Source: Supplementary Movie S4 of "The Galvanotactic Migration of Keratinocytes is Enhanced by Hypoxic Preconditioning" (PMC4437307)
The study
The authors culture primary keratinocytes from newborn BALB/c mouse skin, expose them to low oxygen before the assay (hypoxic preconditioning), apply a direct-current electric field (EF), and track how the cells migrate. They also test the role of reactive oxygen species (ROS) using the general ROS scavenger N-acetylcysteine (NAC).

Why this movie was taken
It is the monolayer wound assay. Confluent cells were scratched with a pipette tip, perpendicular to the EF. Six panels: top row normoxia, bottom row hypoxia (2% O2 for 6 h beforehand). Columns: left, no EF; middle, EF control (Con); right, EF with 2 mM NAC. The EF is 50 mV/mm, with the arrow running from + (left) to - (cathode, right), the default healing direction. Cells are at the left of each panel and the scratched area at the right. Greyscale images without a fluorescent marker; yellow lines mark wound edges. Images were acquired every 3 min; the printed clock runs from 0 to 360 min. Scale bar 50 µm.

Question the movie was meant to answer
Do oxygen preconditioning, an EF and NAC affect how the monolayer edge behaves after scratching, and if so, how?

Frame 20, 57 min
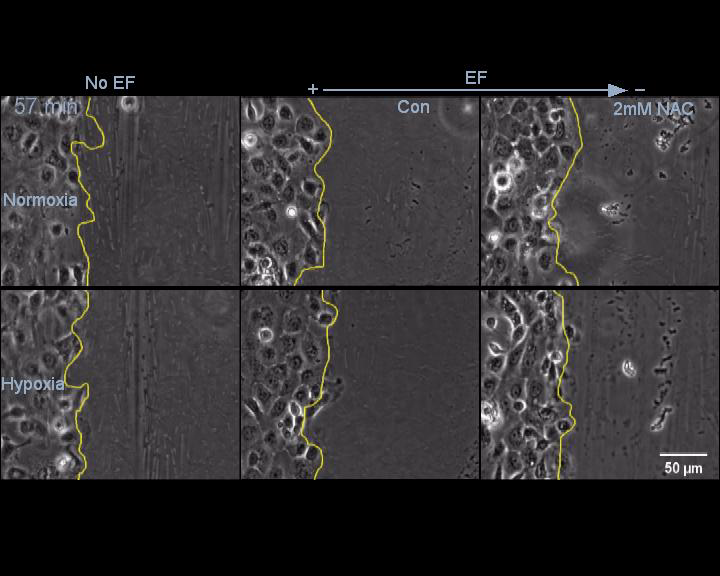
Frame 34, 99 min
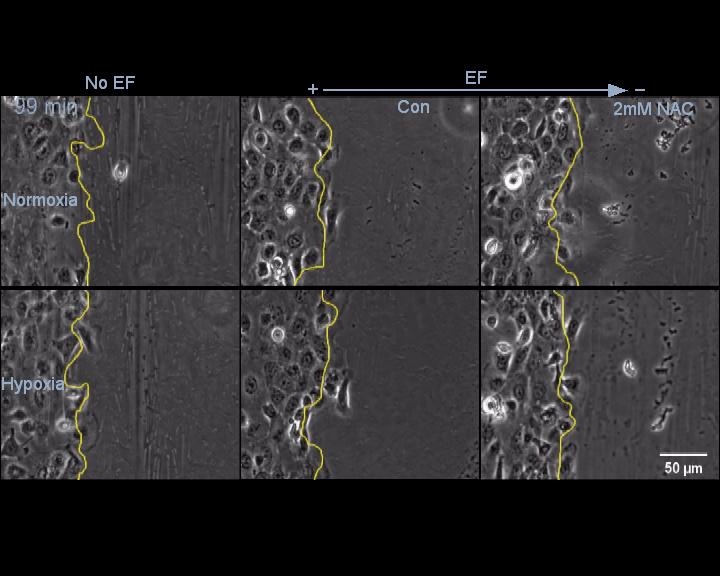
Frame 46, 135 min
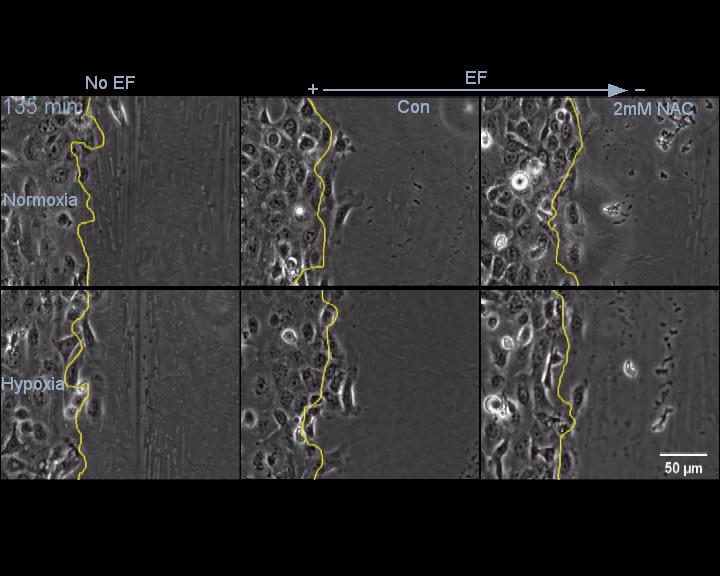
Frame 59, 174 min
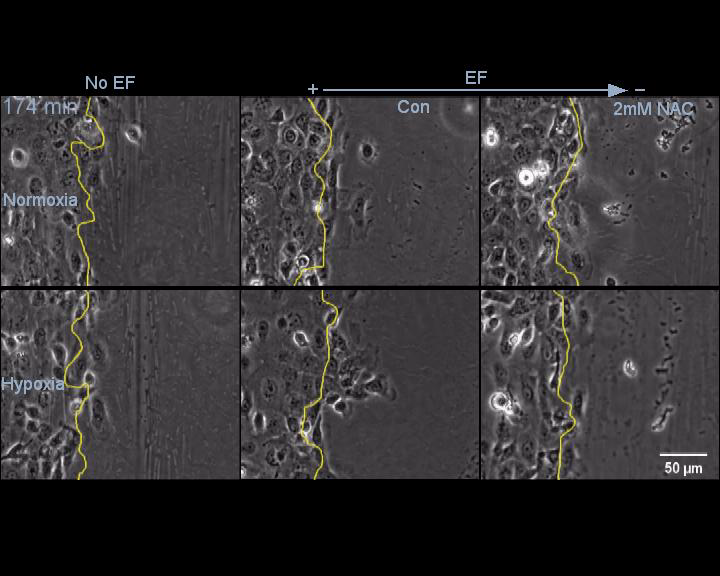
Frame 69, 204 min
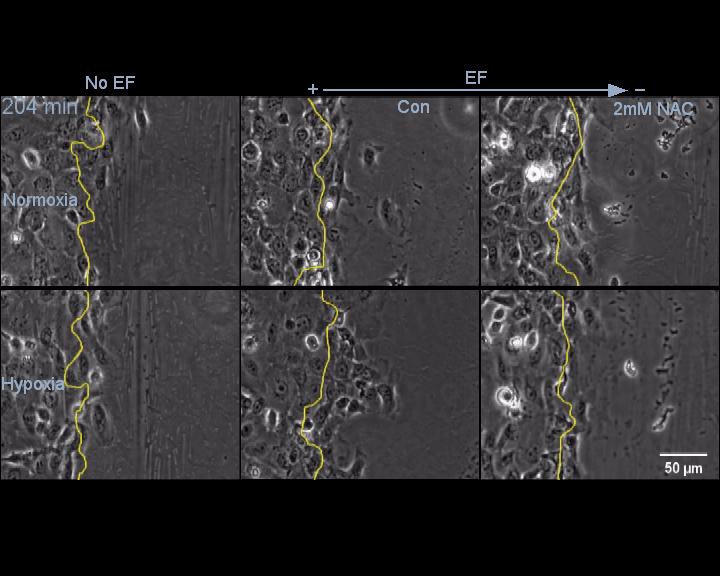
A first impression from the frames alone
A detached keratinocyte shuttles back and forth along the scratch, with shrinking excursions. Seen: compared across the whole movie, the free cell does not drift one way. It lies near the top of the field at about 57-60 min, has moved well down the scratch by about 93 min (roughly 70 µm), is back near the top by about 135 min, down again by about 168 min over a shorter distance (roughly 35-40 µm), and up again by about 186-204 min. Reversals come every 30-40 min or so, while its distance from the margin changes little. My earlier notes treated these legs as separate moves. Known: cells confined to narrow tracks can migrate back and forth by repolarising at intervals. Inference: scratch striae or matrix lines, plus the sheet on one side, may make a quasi-one-dimensional track, so the cell works as a polarity oscillator without an EF. Damping could reflect growing adhesion, since it elongates with time. Flow sloshing or a swap of cells near the top border remains possible.

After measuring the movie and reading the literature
A lone skin cell shuttles along a scratch
One rounded cell that left a scratched sheet of mouse skin cells moved up and down along the scratch for over three hours, turning round about every 30-45 minutes while it slowed, so that its later trips were shorter; other free cells in the same movie did not do this.

What could not be tested comes first: this is one cell, in the only no-EF panel with a clearly freed cell, and no smooth-surface or reporter experiment exists in these movies. The closest internal comparison is negative. A reversal counter that finds four reversals in this cell finds none in 16 other linked objects in the other panels, including the two clearly freed cells, both under EF.

Within that limit the observation is real. A rounded keratinocyte-like cell sits in the margin bulge of the normoxia, no-EF panel, detaches within 20-30 min and enters the scratch. I tracked it through frames 11-79. From frame 20 its legs are +80, -73, +34, -27 and +15 µm, lasting 39, 42, 27, 36 and 39 min; the last ends in settling. Mean leg speed falls from 2.4 to 0.5 µm/min, so shorter trips come mainly from slowing. Two details of the first reading change: the cell drifts about 20 µm outward, and an earlier short excursion at 36-54 min breaks the simple shrinking series.

Velocity along the scratch is anticorrelated at about 39 min more strongly than in over 99% of simulated persistent walks, and reversals are more regular than in about 97% or more of walks with as many reversals. Against an oscillator, a damped cosine fits about one simulated walk in ten as well, and the range travelled is not unusual. With two cycles in a cell picked afterwards, oscillation is suggested, not shown.

Simple artefacts are unlikely. Striae do not move with the cell, a round cell on the same sheet does not follow it, and sheet flow is tiny. No suspended particle stays long enough to test flow directly. At several turns the cell flattens into a dark spindle with protrusions and then rounds and leaves the other way, as an attached cell would; the quantitative link of shape to speed, however, is absent in the first half. Guidance by striae is plausible but untested, and single reversals occur on plain substrate in Movie S3.

The paper does not describe this: Fig. 5 shows only 0 and 6 h, and analysis uses summary measures. Shuttling on fibronectin lanes is known (PMC7153896), as are oscillatory states on aligned topography (PMC5436877). What is left is a neat single example without lane ends. Tracking many freed cells without EF, on scratched and smooth fibronectin, would decide whether the reversal time holds as speed falls.

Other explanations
1. Persistent random walk, perhaps biased along striae, with reversals by chance: about 35%. For: one cell chosen afterwards, damped-cosine fit and range not unusual, S3 keratinocytes also reverse, other free cells in the movie do not shuttle. Against: autocorrelation and interval regularity.
2. Fluid sloshing or stage drift: about 5%. Striae are uncorrelated with the cell (rho 0.04, p 0.76) and drift only 1-2 px along the scratch after frame 11; raw sheet flow uncorrelated (p 0.14), smoothed weakly correlated (rho 0.28, nominal p 0.03, not corrected for autocorrelation) and far too small. A round cell on the same sheet moved 7 px in y while the target covered 32 px. No suspended particle stays in view long enough to test flow on a barely attached cell.
3. Different cells entering and leaving: under 5%; contradicted by the frame-by-frame track and the partly visible cell at the border.
4. A non-keratinocyte (Langerhans cell, melanocyte, leukocyte): about 15%, compatible with the main explanation. For: rounded, early legs 2-3 times the 0.76 µm/min read from Fig. 4J. Against: starts in the margin and settles in the sheet like its neighbours.
5. Elastic tether: about 5%. For: settles about a fixed y. Against: protrusions at turns, lateral drift, no visible tether.

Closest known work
Nearest: PMC7153896 (opened by passages), quasi-periodic migration of MDA-MB-231 cells on short fibronectin microlanes. Same: directed runs, depolarisation, delayed repolarisation, reversal along a line. Differs: lane ends set the turning points, reversal time about 100 min, a cancer line, no decay in the passages read. Left as new: a single primary skin cell doing something similar in an ordinary scratch without ends, with legs shortening as it slows.
PMC5436877 (opened by passages): model of melanoma cells on fibronectin-coated anisotropic posts with persistent, random and oscillatory states; more oscillation with more fibronectin. Differs: out-of-phase lamellipodia in a spread melanoma cell.
PMC10014943 (abstract opening only): Rac/Rho/paxillin oscillation model.
PMC3176770 (abstract opening only): Schwann cells move parallel to microgrooves; no damped oscillation stated there.
PMC10881163 (abstract opening only): keratinocytes migrate persistently with a stable rear; a contrast.
No report of a keratinocyte shuttling along a scratch was found in 8 searches of titles and abstracts.

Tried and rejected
Stage drift: direct matching of striae shows 4 px sideways drift in the first 8 frames only; an earlier phase-correlation estimate gave larger shifts and was replaced. Fluid motion: compared with striae, sheet flow and round sheet cells. Cell swap: frame views. Damped cosine as proof of oscillation: rejected. Shape-speed link: absent in frames 22-57, used only qualitatively. Full track including the clipped early leg: the regularity weakens (CV 0.14 to 0.27) but remains unusual. Search for a second shuttling cell in the five other panels: none, by a counter that finds 4 reversals in the target. One script failed midway and its remaining parts were rerun. Fig. 5 scale versus movie scale: consistent.

